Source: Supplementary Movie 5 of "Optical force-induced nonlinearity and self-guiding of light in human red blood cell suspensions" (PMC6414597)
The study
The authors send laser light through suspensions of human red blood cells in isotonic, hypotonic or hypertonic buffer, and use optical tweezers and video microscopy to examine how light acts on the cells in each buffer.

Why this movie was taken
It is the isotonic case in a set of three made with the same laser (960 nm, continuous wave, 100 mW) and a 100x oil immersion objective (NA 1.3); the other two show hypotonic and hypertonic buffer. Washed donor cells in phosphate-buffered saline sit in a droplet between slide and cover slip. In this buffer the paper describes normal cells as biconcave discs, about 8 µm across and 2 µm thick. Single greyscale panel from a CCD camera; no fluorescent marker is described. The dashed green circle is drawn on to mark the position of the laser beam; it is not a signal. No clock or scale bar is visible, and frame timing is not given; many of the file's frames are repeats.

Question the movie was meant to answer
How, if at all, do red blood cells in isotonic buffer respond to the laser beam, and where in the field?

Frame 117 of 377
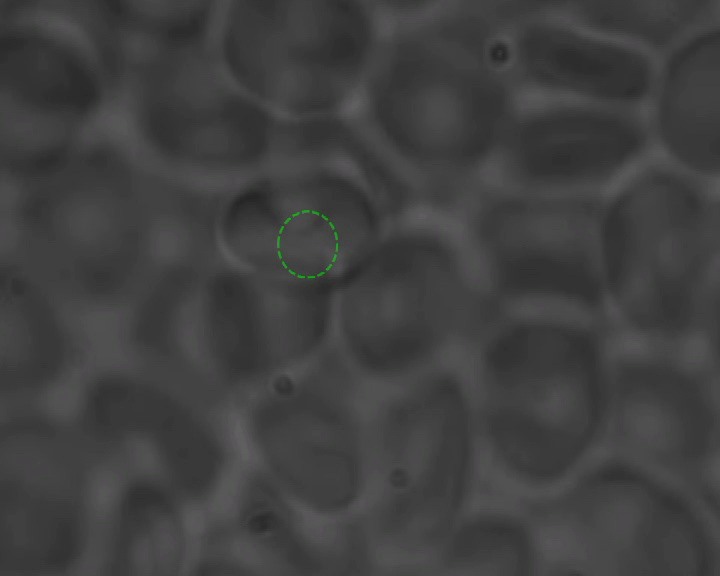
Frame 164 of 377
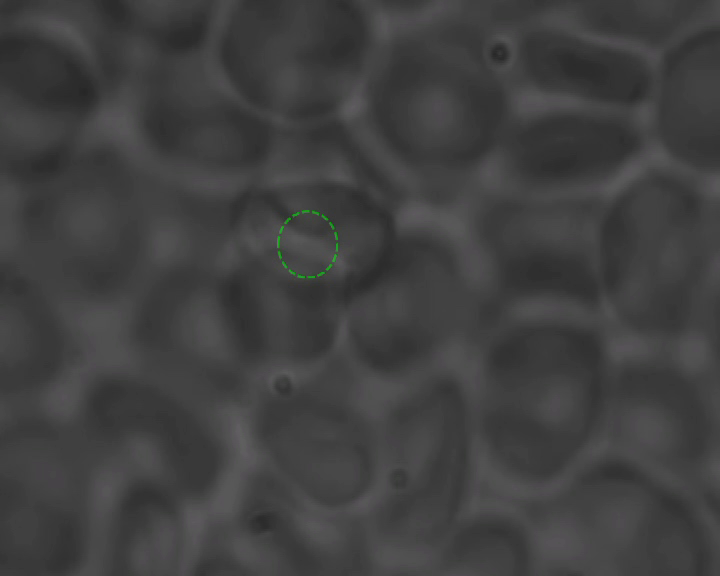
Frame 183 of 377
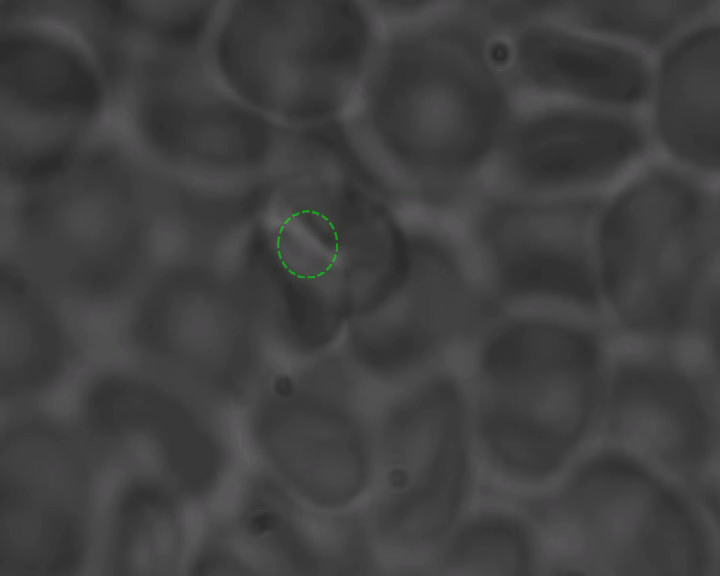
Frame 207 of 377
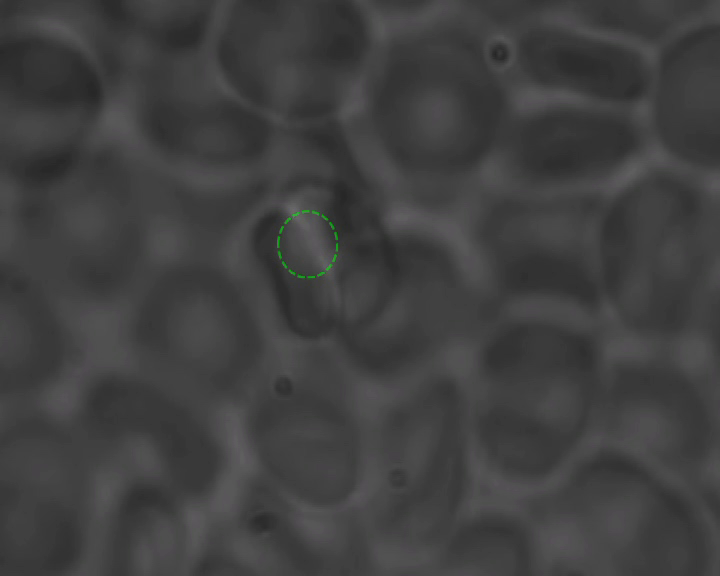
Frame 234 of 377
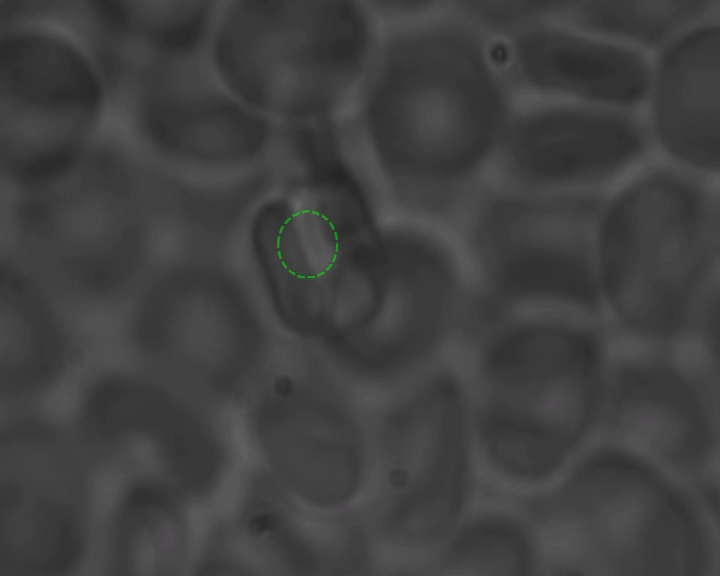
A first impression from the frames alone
A long quiet hold breaks, and several cells then move together. Frames: the first captured cell keeps its oval outline and dark lobe from about frame 64 to 148. Between frames 158 and 183 the lobe disappears, the cell shifts, the lower cell enters and tips, and the upper disc begins to condense. The second cell had been creeping slowly throughout the hold, while the fast phase starts abruptly. Inference: the first pose may be metastable, with its tipping triggered once the second cell reaches a critical overlap with the focus. Capture would then be a cooperative, threshold-like step rather than independent arrivals. An operator change in power or focus is an alternative, although distant cells do not change abruptly at that time.

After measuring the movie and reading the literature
A trapped blood cell waits, then neighbours join
In one recording, a red blood cell pulled to a laser spot sat almost still, then within one image interval it and cells close around it began moving together, and a neighbouring cell ended up standing on edge at the beam.

What is missing comes first. The proposed cause needs a power log, repeats with and without neighbours, and faster sampling; none exists here. The trigger is therefore untested, and everything below rests on one event in one isotonic movie.

Red cells near a focused infrared beam are drawn in and usually turn on edge. Here the first captured cell waits, then several cells move at once. That is real. With repeats removed, 80 distinct images remain. Change at the focus sits at background from about frame 67 to 151 and more than triples by the next image, 155. In that interval 4 of 5 near windows (first cell, lower cell's right edge, wedge cell, top disc rim) exceed every step seen in the hold; 0 of 7 other windows do. Rings beyond 200 px do not react at 155, and far sharpness is steady in a test that would show a half-pixel blur, so a stage or focus move is unlikely. By frames 183-207 the lower cell is an upright capsule at the beam and the first cell is displaced right.

Did the lower cell creep to a critical overlap? Its left edge moved fast to frame 99, barely from 99 to 127, then 1.8 and 0.9 px in the last two intervals before the break. The wider arc window does not show that renewal, and control cells drift as much. So the idea is neither shown nor excluded. Slow change in the focus ran through the whole hold, which could be the held cell turning.

Other movies give a mixed count. The hypertonic one has a quiet spell and a restart near the beam, with a slight earlier rise; the hypotonic one has none in 53 images although a neighbour touches the focus. That is 1 of 2, in different buffers.

My best reading is a crowded-trap rearrangement, in which a poorly settled cell slips and its neighbour takes the trap (0.55). Motion at the centre builds over four images, but the first cell is at full speed at once and the distant top rim jumps simultaneously, as after a power or beam change. That rival stands at 0.3; the bright streak wanders and cannot serve as a beam marker.

The paper shows the attraction and says clusters form quickly; Fig. 3a is a snapshot, and no hold or break appears in the passages read. Nearest in print is PMC5827716, where contact by newcomers shortens residence in an optical well; flat red cells are computed to be unstable and intrusion in crowded samples is known. What remains new is one timed example, worth repeating but no evidence of a threshold.

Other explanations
(1) Operator change of laser power or small beam shift: about 0.3. For: local, far cells and sharpness unchanged, full first-step speed, top rim jumps as at capture (2.37 px against 3.0-4.2 at 47-52). My earlier counter-argument, that the bright streak stays put, fails: the streak centroid moves about 20 px within the circle over 155-239 and is a cell feature, not a beam marker. No power log, so untestable here. (2) Stage or focus move: about 0.03; no matching far shift or sharpness change. (3) Sudden release of the first cell or neighbour from the glass: about 0.1, untestable. (4) Repeated frames or compression faking the hold: about 0.02; repeats removed and far noise constant, though sub-pixel creep could be hidden. (5) Cooperative threshold at a critical overlap, as the reader proposed: about 0.1, counted within the main explanation.

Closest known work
Nearest: PMC5827716 (opened, passages). Same: newcomers in contact with a pre-trapped particle build instability and shorten residence (about 7 s to 0.6 s). Differs: small particles in an optofluidic lattice with flow, counted over repeats. PMC9867239 (opened, passages). Same: NA 1.3, red cell, flat pose unstable, edge-on stable. Differs: isolated cell, computed. PMC7227430 (opened, passages). Same: surrounding cells enter the trap in crowded samples. Differs: no hold-and-break timing. PMC13671685 (opened, passages): single-beam confinement of a red cell in tilt; no neighbours in passages read. Left as new: only that one such hold-then-joint-move event is timed in a crowded red-cell layer.

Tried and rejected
Ray edge tracking of the lower cell jumped between two edges; window displacement used instead (known shift 1.5,-2.0 recovered). Dust speck did not track. My first statement that the lower cell stopped from 99 to 151 was too strong and is withdrawn. The streak as a beam marker is withdrawn. Order of movement is unresolved within one image interval. No timing, so no physical durations or speeds.

